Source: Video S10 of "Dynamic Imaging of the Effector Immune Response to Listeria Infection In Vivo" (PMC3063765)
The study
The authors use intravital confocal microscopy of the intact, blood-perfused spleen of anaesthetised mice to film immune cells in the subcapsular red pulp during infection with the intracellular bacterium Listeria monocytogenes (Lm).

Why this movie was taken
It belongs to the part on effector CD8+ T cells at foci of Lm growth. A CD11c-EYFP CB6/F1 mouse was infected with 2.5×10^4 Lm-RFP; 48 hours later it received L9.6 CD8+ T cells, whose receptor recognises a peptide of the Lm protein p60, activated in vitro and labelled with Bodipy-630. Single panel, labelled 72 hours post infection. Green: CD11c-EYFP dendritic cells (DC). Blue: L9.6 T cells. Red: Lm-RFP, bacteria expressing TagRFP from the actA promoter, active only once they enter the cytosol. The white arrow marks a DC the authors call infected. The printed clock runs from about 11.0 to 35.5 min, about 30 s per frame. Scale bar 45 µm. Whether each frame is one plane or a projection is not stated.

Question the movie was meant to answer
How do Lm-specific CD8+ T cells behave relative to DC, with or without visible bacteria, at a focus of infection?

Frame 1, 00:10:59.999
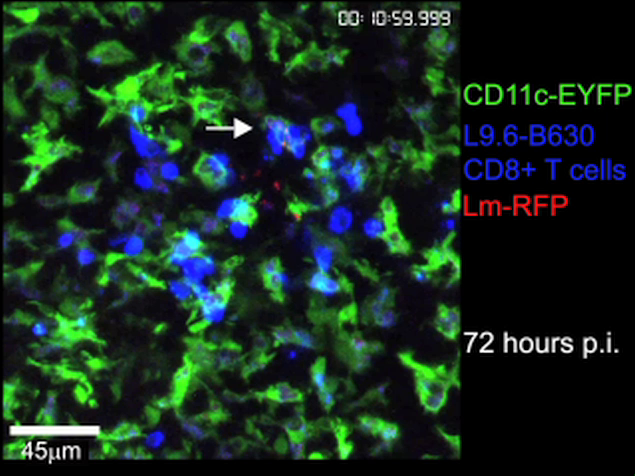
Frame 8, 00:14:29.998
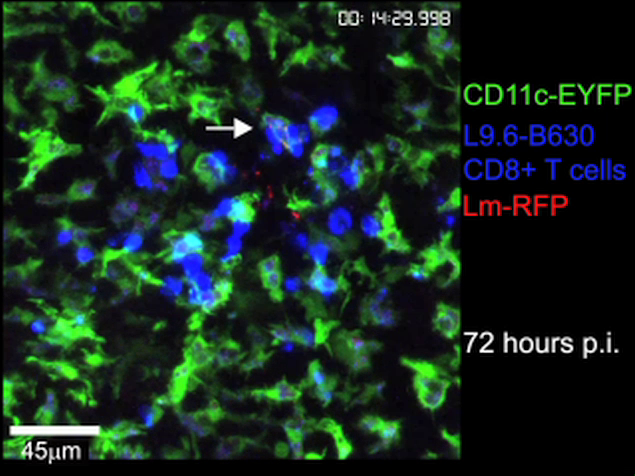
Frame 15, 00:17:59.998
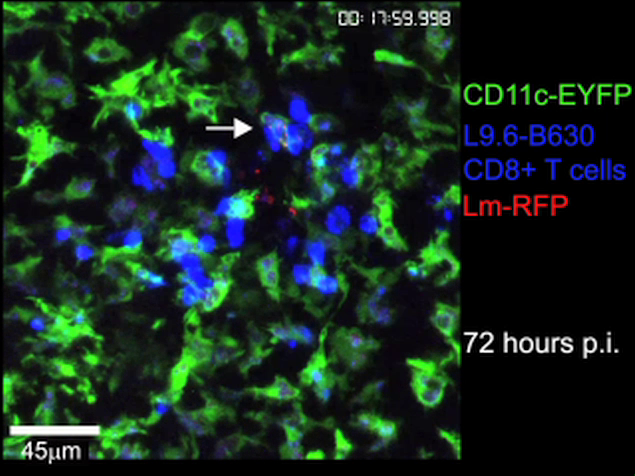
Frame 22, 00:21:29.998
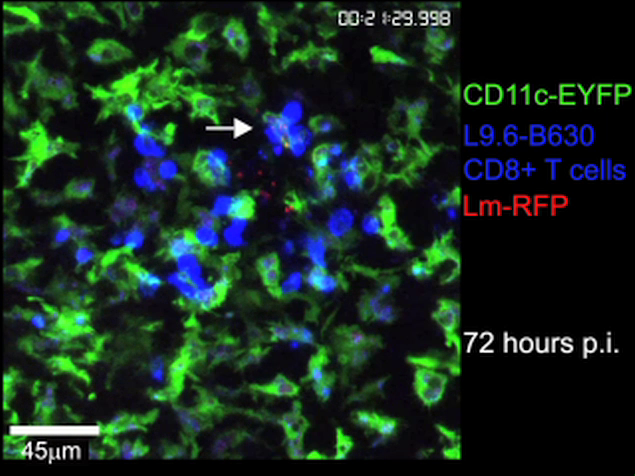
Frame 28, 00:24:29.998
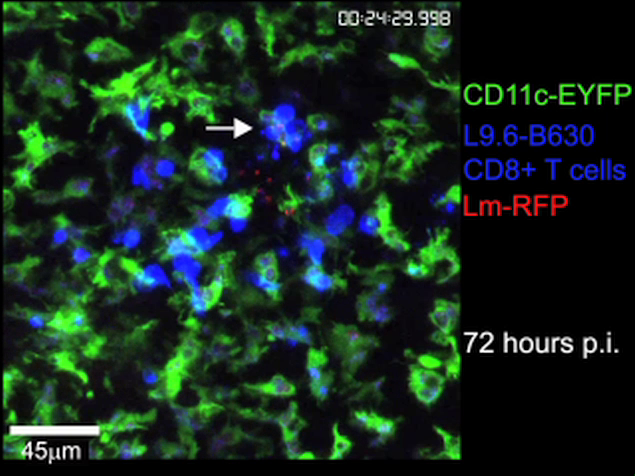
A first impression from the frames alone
A very active EYFP-positive body stays beside bacteria for the whole movie and no T cell stably attaches to it. Frames: this body thins (about frames 9-16), spreads again and puts out several processes (about 19-37) while Lm-RFP specks stay at or over its lower edge. L9.6 cells crowd DC 15-30 µm away, but none settles on it. Knowledge: a DC containing cytosolic Lm would be expected to present p60 peptide. Inference: it may be sampling bacteria held in another cell, be too recently infected to present, have lost MHC class I presentation, or be one process of a DC whose T cells sit out of plane. It is the clearest exception to T cells gathering wherever DC and bacteria meet.

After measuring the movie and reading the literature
Probing dendritic body beside bacteria, mostly without T cells
In an infected mouse spleen, one small probing dendritic-cell body stays beside two specks of Listeria for about 25 minutes and no whole Listeria-specific killer T cell docks on it; whether the bacteria are inside it is unresolved, and other bacteria-bearing spots in a second movie also mostly lack a T cell.

Two tests the claim needs could not be passed. Whether the bacteria lie inside the body cannot be settled without a z-stack, and nothing in the movie reads out antigen presentation. A co-motion test was tried, but its real-cell control was uninformative.

At a Listeria focus in the spleen, p60-specific CD8 T cells pile onto dendritic cells. The first reader picked one small EYFP-bright body that stays beside bacteria and is left alone, and called it the clearest exception.

The body is real. After drift correction it stays put through 50 of 50 frames while thinning, spreading and extending processes; its section is 44-88 µm2. Two bacterial specks remain at its lower edge. No cell-sized T cell comes within 10 µm of its centre in any frame.

Details weaken the claim. T cells are mostly 8-16 µm away, not 15-30. In 12 of the last 13 frames a small Bodipy-labelled object abuts the body, perhaps the edge of a T cell out of plane, perhaps debris. Nor is the body alone: 3 of 13 EYFP peaks near the focus are rarely touched, though 9 of 13 have lasting T-cell neighbours. In Video S9, 8 of 8 red peaks with high EYFP lack a nearby L9.6 cell for most of the clip, with bleed-through not excluded. The same measure finds T cells in 50 of 50 frames at the arrowed cell.

Are the bacteria inside? Their centre is outside the outline in 21-24 of 24 frames from 6 to 29, but overlaps it in most of frames 1-5 and in 8-15 of the last 21. The specks do not move with the body, while a synthetic carried speck does. But bacteria in the arrowed infected cell do not correlate with that cell either, because it hardly moves. So this evidence only leans towards outside.

The paper offers a plausible host: by 48 hours about half of the bacteria co-localise with myelomonocytic cells, unlabelled in this movie, and Figure 3C shows a similar body beside them. The authors also suggest that peripheral bacteria may lie in non-fluorescent neighbours. I saw no description of this body or of an unattended bacteria-associated dendritic cell, but Text S1 was unavailable.

In liver foci the same group found that these T cells did not directly engage infected cells. What remains new is one cell-scale example in spleen. I favour, at 45%, a dendritic process beside bacteria in an unlabelled cell; out-of-plane contact (25%) and ordinary variation (20%) follow. Failed presentation is possible (5%) but untested.

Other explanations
1. Bacteria-bearing DC whose T-cell contact is out of plane or starting: 25%. For: Bodipy-630 object abutting in 12 of 13 late frames; Methods describe 30 s series and only sometimes 3x10 µm stacks. Against: object small, may be debris.
2. Ordinary variation, a bacteria-associated DC not visited in this window: 20%. For: 3 of 13 EYFP peaks near the focus are rarely touched; 8 of 8 S9 peaks lack a near L9.6 cell most of the time. Against: three arrowed-DC peaks 50/50.
3. Infected DC not presenting p60 (too recent, or MHC class I lost): 5%. Untested; no MHC, antigen or infection readout.
4. EYFP-bright fragment of a damaged cell: 5%. For: small. Against: active extension for 25 min.
Drift, bleaching or splicing do not explain the shape changes.

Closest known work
Nearest: PMC5958313 (opened), same group, liver Listeria foci: effector L9.6 CD8 cells did not directly interact with infected cells in foci but arrested hundreds of µm away. Same: live Lm not contacted by L9.6 cells. Differs: liver, no DC label, population level. Left as new: one DC-scale example in spleen.
PMC3063765 (opened): same data, see above.
PMC2837408 (opened): Leishmania liver granulomas; long antigen-dependent CD8 contacts only with infected Kupffer cells. Same: contact differs between cells of one focus. Differs: parasite, organ.
PMC2897891 (not opened, abstract opening): DC in BCG granulomas restrict T-cell responses; a lead.

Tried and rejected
Rejected: drift, bleaching or splicing as cause of shape change. Rejected: body is an L9.6-EGFP T cell, since it is branched with almost no Bodipy-630. Weakened: co-motion as evidence that bacteria are outside; synthetic control 1.0, real control uninformative. Checked: result does not depend on green subtraction. Weakened: 'clearest exception', by 3 of 13 peaks and S9. The paper was read in the same batch as the first pixel look, so not fully blind. Searches 18-20, 25, 26 gave no direct match.

